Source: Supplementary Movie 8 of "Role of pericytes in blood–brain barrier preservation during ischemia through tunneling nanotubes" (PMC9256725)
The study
The authors co-culture human brain endothelial cells, pericytes and astrocytes, and ask whether these cells exchange organelles such as mitochondria, and by what routes, in normal conditions and after ischemia-like stress.

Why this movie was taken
It belongs to the live imaging of untreated co-cultures with endothelial cells (hCMEC/D3 line) as possible donors and normal human astrocytes as possible acceptors, early in co-culture, about 1 h after seeding. Before mixing, endothelial mitochondria were labelled with MitoTracker Deep Red, which depends on membrane potential (red), and washed for about a day to limit dye leakage; astrocyte plasma membranes were labelled with CellMask Orange (shown in blue). The grey background is probably transmitted light, but this is not stated. Single panel, live time-lapse fluorescence microscopy. The printed clock runs from 0 to about 22 min, so about 7.5 s per frame if evenly spaced. Scale bar 25 µm.

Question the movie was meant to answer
How do the red-labelled mitochondria of the endothelial cell behave over time relative to the neighbouring astrocyte, and does any red signal change location?

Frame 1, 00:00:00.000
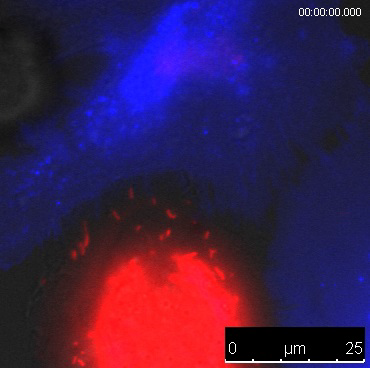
An hCMEC/D3 endothelial cell is spreading beside astrocytes about an hour after seeding, and the movie tests whether any of its mitochondria cross into a neighbour. In the brain, endothelial cells and astrocytes together maintain the barrier. In other cell pairs, mitochondria have passed through tunnelling nanotubes, in vesicles or across direct contacts.

MitoTracker fills a dense central mass in the endothelial cell, too saturated to resolve single organelles. Ahead of it, separate rods about 1–2 µm long, and one near 6 µm, lie in a thin margin facing the astrocyte. This margin carries no label of its own, so its extent is inferred from the mitochondria and faint transmitted-light texture. Mitochondria in such margins are usually carried along microtubules by kinesin and dynein, but one frame shows no motion.

CellMask outlines two flat astrocytes that meet along a line of small gaps; the nearer one's ragged edge curves around the endothelial cell. Its bright puncta are probably endocytosed membrane. The foremost mitochondria sit only a few micrometres from that edge, with none clearly across it and no bridge resolved. The near astrocyte's thick region already holds a weak, finely textured MitoTracker signal and a small spot. Other parts of the cell with equally strong CellMask lack it, so channel bleed-through is unlikely. It is probably the astrocyte's own mitochondria carrying dye, since mitochondrial dyes can pass between cells without mitochondria [PMC10917768], though earlier transfer is possible. This is the baseline for judging later change.

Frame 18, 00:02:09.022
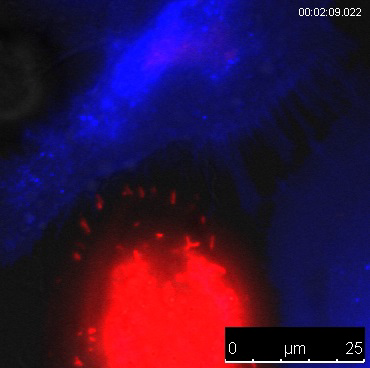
The astrocyte beside the endothelial cell is pulling back. Its edge retreats about 5 µm in two minutes, and its puncta and thick body shift the same way while the endothelial mass does not, so stage drift cannot explain it. Small gaps along its border with the astrocyte on the far side widen steadily, leaving CellMask-positive strands, probably retraction fibres still anchored by adhesions while actomyosin contracts. Contact repulsion, incomplete settling after seeding or light stress could each be the trigger.

Within the endothelial margin, more mitochondria now sit in an arc near the front, consistent with outward transport along microtubules. The long rod no longer appears as one piece, so it may have divided or left focus. The retreat widens the central gap from these mitochondria to the astrocyte to about 8 µm. None crosses, and the astrocyte's weak MitoTracker signal moves with its body, brightening only slightly, so there is no evidence of new transfer.

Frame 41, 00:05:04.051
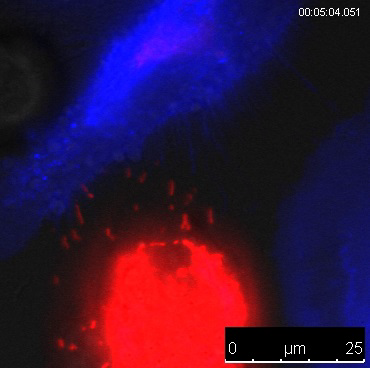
The astrocyte is losing its attachment to the astrocyte on the far side. Between about 3.5 and 4.5 min most of the strands bridging them thin and disappear, leaving one fine strand across a gap of about 15 µm. Its edge retreats only 1–3 µm opposite the endothelial mitochondria but 5–8 µm toward the other astrocyte, and its body brightens, probably because contraction gathers membrane into a thicker region once adhesions release. Rounded blebs 2–3 µm wide swell and shrink within about half a minute along its surface; in other cells such blebs form where membrane detaches from the underlying actin [PMC7817837], so cortical contraction is likely. As the largest retreat faces the other astrocyte, endothelial contact is unlikely to be the only trigger.

The endothelial arc of mitochondria meanwhile advances about 2 µm, largely keeping its spacing. Such slow, collective movement suggests the spreading margin carries them forward, so I leaned too heavily on individual microtubule transport earlier. More rods separate from the central mass behind them.

On one flank, foremost mitochondria now lie at or within 2 µm of the astrocyte's edge, perhaps in contact, though without depth overlap is unresolved. None is seen inside; the astrocyte's own MitoTracker signal moves with its body and brightens as the cell compacts, while its small spot fades.

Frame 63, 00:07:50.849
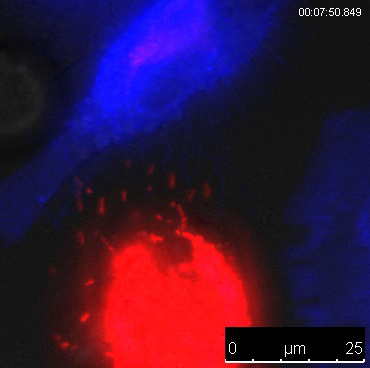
The astrocyte first bulges and then collapses on the flank nearest the endothelial mitochondria. Until about 7 min its bright rim there swells up to 3 µm toward them, and its MitoTracker-positive region shifts almost 2 µm the same way. Then, within about a minute, this flank draws in and becomes a smooth, tapered process with few puncta, as tension would produce once local adhesions fail. Blebs crowd its edge throughout. The far astrocyte's border turns jagged at about the same time; the endothelial mitochondria stay equally sharp, so a focus shift is unlikely to explain either change. The last strand between the two is now a short stub, but a fringe of fine retraction fibres still reaches from the near astrocyte toward the endothelial margin.

As this flank withdraws, the mitochondria that had seemed to touch it stay on the endothelial side, 1–2 µm from the new edge, so they were probably only neighbours. The foremost arc advances 1–2 µm, but a rod behind it travels about 5 µm and catches up, and a thread extends from the central mass. Margin spreading alone therefore no longer explains the movement; microtubule transport probably contributes. The astrocyte's own MitoTracker signal strengthens and shows thread-like edges, which fits its own mitochondria being gathered into a thicker body rather than new transfer.

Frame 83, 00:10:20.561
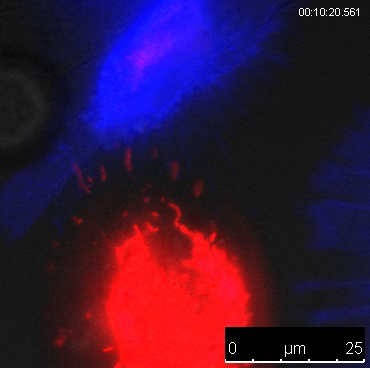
The endothelial cell is now clearly transporting individual mitochondria outward. One rod passes slower neighbours, covering about 7 µm in 75 s, then creeps to the astrocyte's edge, about 9 µm in all. Sustained travel at roughly 0.1 µm/s fits kinesin on microtubules, with slowing near the margin. A second rod catches an almost stationary one and they appear as one longer rod; nearby, two rods form a U and then a single body. Fusion is plausible, but overlap or reorientation is not excluded.

The far astrocyte keeps withdrawing: its border recedes about 4 µm in most places, and more where it splits into fingers. The near one has almost stopped retreating, as its border opposite the endothelial cell holds to within about 1 µm. Transport in the endothelial cell, rather than any approach by the astrocyte, therefore closes the gap. The near astrocyte's blebs persist, and its side process thins where it joins the body.

The leading rod is faint and within about 1 µm of that body, so contact is possible. None is resolved inside, and the astrocyte's own MitoTracker signal stays in place.

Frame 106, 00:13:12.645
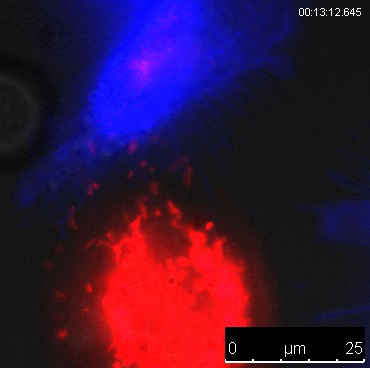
The endothelial cell has brought its foremost mitochondria up to, and in one case across, the astrocyte's outline. The faint leading rod passes the bright CellMask border at about 10:40, briefly drops back, and by about 12 min lies 2–3 µm inside it. The astrocyte contributes, because its tip also advances about 2 µm over this zone. The rod stays dim, so it could lie in an endothelial margin above or beneath the astrocyte as well as within it. Behind it, a flank rod advances about 5 µm, roughly half of it in the first minute, then slows at the edge; its neighbour gains about 2 µm. Both now overlie CellMask signal. Small fragments leave the central mass and travel several micrometres into the space behind them, suggesting continued supply.

The astrocyte's side process shortens by roughly 4 µm while its thin base broadens and fills with blebs, so the astrocyte, too, brings membrane to the meeting point. A long rod beside this process fades away; focus loss, depolarization or movement beneath the membrane could explain it.

The far astrocyte's fingers narrow or disappear. Inside the near astrocyte, the MitoTracker signal brightens, and fine, dim threads now reach from it toward the tip. Continuous with that network and dimmer than most arriving rods, they are probably the astrocyte's own mitochondria carrying dye. No mitochondrion is seen travelling from the border to the network.

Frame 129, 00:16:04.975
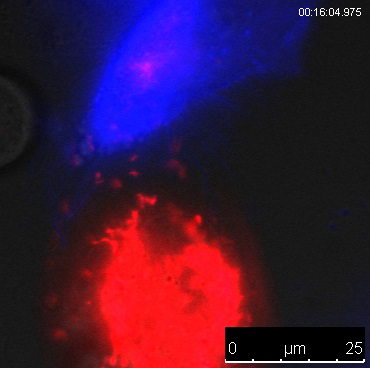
The near astrocyte is shifting from retreat to reshaping. Its side process persists until about 15 min, then vanishes within half a minute, leaving a faint CellMask veil and a cluster of blebs; final adhesions have probably released. Its opposite flank broadens into a sheet, while its tip holds to within about 0.5 µm. The far astrocyte's last lobe disappears over the same late period, completing a withdrawal that has run since the start, so retraction explains its loss better than focus.

The endothelial cell keeps supplying its margin. One fragment moves outward nearly 4 µm in under two minutes, while others move sideways and join into a branched body, suggesting fusion or overlap.

Two more foremost mitochondria now pass across the astrocyte's outline. A faint, blurred one moves about 5 µm inward between 13:35 and 15:30, the first 3 µm at about 0.08 µm/s. The border hardly moves meanwhile, so the astrocyte sliding over it cannot explain this; motor transport can. A bright rod at the border loses about three quarters of its signal within 15 s, at about 14:10, and remains as a dim spot that drifts 1–2 µm inward. Such dimming fits a move out of the focal plane, or depolarization. These are the best candidates yet for uptake, but an endothelial margin reaching above or beneath the astrocyte would look the same. A spot just inside the tip forms where this dim remnant meets threads from the astrocyte's own network, so its source is mixed.

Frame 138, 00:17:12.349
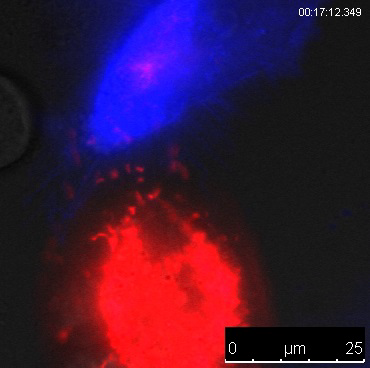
The endothelial cell is breaking mitochondria out of its dense network and sending them to the margin. The branched body ahead of the central mass separates into two rods within about 30 s. A small third piece seems to leave it, jump 2–3 µm outward in one frame interval (roughly 0.3 µm/s, within the motor-driven range) and stall behind the foremost group. Such quick separation makes the fusion I suggested earlier doubtful; overlap fits better, though transient fusion followed by fission is possible. Beads also detach from both shoulders of the mass.

The astrocyte's tip becomes smooth and blunt, its blebs largely disappear, and fine CellMask strands remain fanned out beside it, probably adherent membrane or retraction fibres.

MitoTracker spots just inside this tip become clearer and now number two or three. The brightest includes the dim remnant of the foremost endothelial rod, which can be followed back to the border, but it overlaps threads from the astrocyte's own network, so its brightening could come from either cell. The blurred mitochondrion that moved in earlier holds about 2 µm inside the flank. This strengthens the uptake candidates, yet both would look the same in an endothelial margin lying over or under the tip. The deeper network receives no visible arrival, so it gives no sign of onward transport.

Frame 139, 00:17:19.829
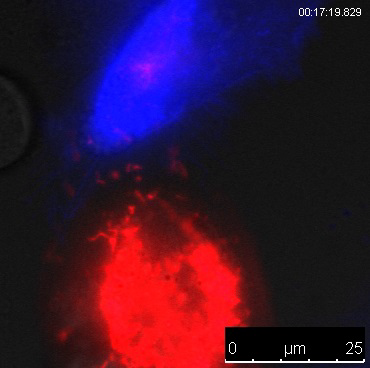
Neither cell makes a clear move in these 7.5 s. The endothelial mitochondria hold their arrangement, with the foremost group shifting by only about 0.5 µm, so they are probably paused or tethered near the border rather than in sustained transport.

The endothelial cell's dense MitoTracker mass seems to open up, and marginal mitochondria dim by about a fifth. Depolarization could dim this potential-sensitive dye, but the unrelated CellMask strands dim by a similar fraction in the same frame, and fine detail in both stays as sharp as before. A drop in excitation or detection therefore fits better than depolarization or a focal shift. The wider dark gaps appear where saturated signal falls below its ceiling, not because mitochondria leave.

The MitoTracker spots in the astrocyte's tip lose brightness along with everything else: the inner one stays clear and the one at its edge weakens. This weakening says nothing about their location, so the case for uptake is unchanged. None crosses the border here, and the deeper network stays put.

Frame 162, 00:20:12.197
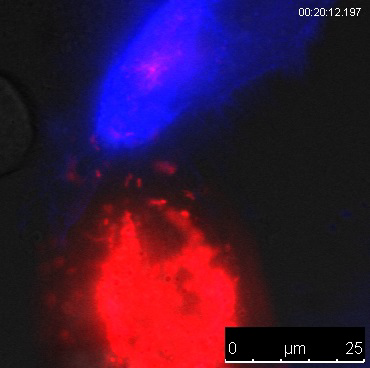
The endothelial cell is now rearranging its mitochondria near the border more than pushing them forward. Some foremost rods drop back about 2 µm, giving ground the earlier outward runs had gained. Such reversals suggest dynein now competes with kinesin, although movement of the margin itself could contribute. Just ahead of the dense mass, two rods pair, separate, then meet end to end in the last minute, which could be fusion or mere alignment. A bead on one shoulder appears within a minute and then stays put, probably anchored, while more fragments become visible along one flank.

The astrocyte's tip shifts sideways by about 1 µm, one flank drawing in while the other moves out. Its deep MitoTracker network moves with the body, but the main spots overlapping the tip stay nearly in place. The blurred mitochondrion that had moved inside the flank returns about 2 µm toward the border, in step with the endothelial rods that drop back. This weakens my uptake candidates: endothelial mitochondria beneath or above the tip would behave this way, though local tethering or transport inside the astrocyte is possible.

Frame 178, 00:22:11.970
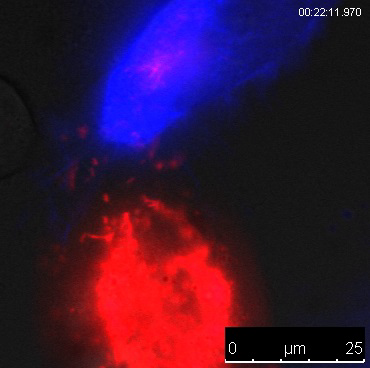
The endothelial cell resumes outward delivery: a rod beside the dense mass travels about 6 µm in roughly 75 s, about 0.08 µm/s, and reaches the group below the astrocyte's tip. That steady run fits kinesin. A mitochondrial thread on one shoulder lengthens about 2 µm in the first minute, then holds, probably pulled out by a motor, though refocusing may contribute. The bright rod ahead of the mass reorients and becomes forked, so branching, fusion or overlap is possible.

The astrocyte's tip slides about 1 µm sideways, and its flank sheet draws in, leaving a ragged, stranded edge. MitoTracker spots beside the tip drift 2–3 µm away from it. Those overlapping it rearrange. The blurred mitochondrion inside the flank, after a short move inward, comes back 2–3 µm until it lines up with a rod at the edge and straddles the border. Movement in and out across the outline favours mitochondria in an endothelial margin over or under the astrocyte, although uptake cannot be excluded without depth.

The deep network keeps moving with the astrocyte's body and receives no visible arrival. Its summed MitoTracker signal is now about four times that at the start, from leaked dye, compaction, better focus or more of it entering view. Over 22 min the movie shows delivery to the contact zone and passage across the astrocyte's outline, but not entry into its cytoplasm.

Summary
Soon after seeding, the endothelial cell spreads and carries MitoTracker-labelled mitochondria from a dense central network into a thin, unlabelled margin, while the neighbouring astrocyte rounds up and blebs. From 0 to about 8 min the astrocyte loses its CellMask-positive strands to a second astrocyte. It retracts 4–8 µm opposite the endothelial cell and over 10 µm toward the second astrocyte, probably through actomyosin contraction as adhesions fail. One flank briefly bulges, then collapses at 7–8 min. Endothelial mitochondria move into the space, first mostly as a slowly advancing arc, which fits margin spreading. From about 8 min individual rods run outward at up to 0.1 µm/s, probably on microtubules, while the astrocyte's border holds or advances slightly. At least three mitochondria pass across the astrocyte's projected outline, starting at about 10:40 and again at 13:35–15:30, and become or stay dim. After 15 min the astrocyte's side process disappears and its tip becomes blunt, and by then the second astrocyte has left the field. Around 17–20 min the foremost mitochondria pause or partly reverse; outward delivery resumes by 22 min.

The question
The movie answers this partly. MitoTracker signal clearly changes location: endothelial mitochondria travel toward the astrocyte, close the gap and cross its CellMask border in projection. The best candidates are the leading rod from 10:40, a blurred mitochondrion that moves about 5 µm inward from 13:35 while the border hardly moves, and a bright rod that dims at about 14:10 and persists as a spot inside the tip. Crossing is therefore traceable, but entry is not shown. The blurred mitochondrion returns, apparently straddling the border by 22:11, and the spots do not follow the astrocyte's sideways shift, as expected for an endothelial margin above or below it. The astrocyte's deep MitoTracker network was present at 0 and receives no visible arrival, and no tunnelling bridge is resolved. Uptake remains possible, but is not demonstrated without depth information.

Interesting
First, the astrocyte retracts largely from the other astrocyte while endothelial mitochondria approach. Retraction is certain; its cause is not. It could reflect contact repulsion, incomplete adhesion or light stress. Astrocytes imaged alone, at lower light dose and with myosin II inhibited, would separate these.

Second, the endothelial cell sends many mitochondria into the margin facing the astrocyte, and some beneath, above or into it. They might fuel spreading or respond to the neighbour. I am confident of delivery and of the crossings in projection, but not of dependence on the astrocyte, because the opposite side is out of view. Whole-cell tracking with and without an astrocyte, a membrane label for the endothelial cell, plus nocodazole or kinesin-1 knockdown, would test this.

Third, the astrocyte's deep MitoTracker signal brightens about fourfold in sum and resolves into threads, some reaching toward the tip from about 10–13 min. These are probably its own mitochondria stained by transferred dye, as mitochondrial dyes can pass between cells without mitochondria [PMC10917768]; bleed-through is unlikely because equally CellMask-bright regions lack it. Compaction, focus and movement into view may exaggerate the rise, and earlier transfer is not excluded. My confidence is moderate. A genetically encoded endothelial mitochondrial tag, single-label controls and confocal z-stacks would discriminate.

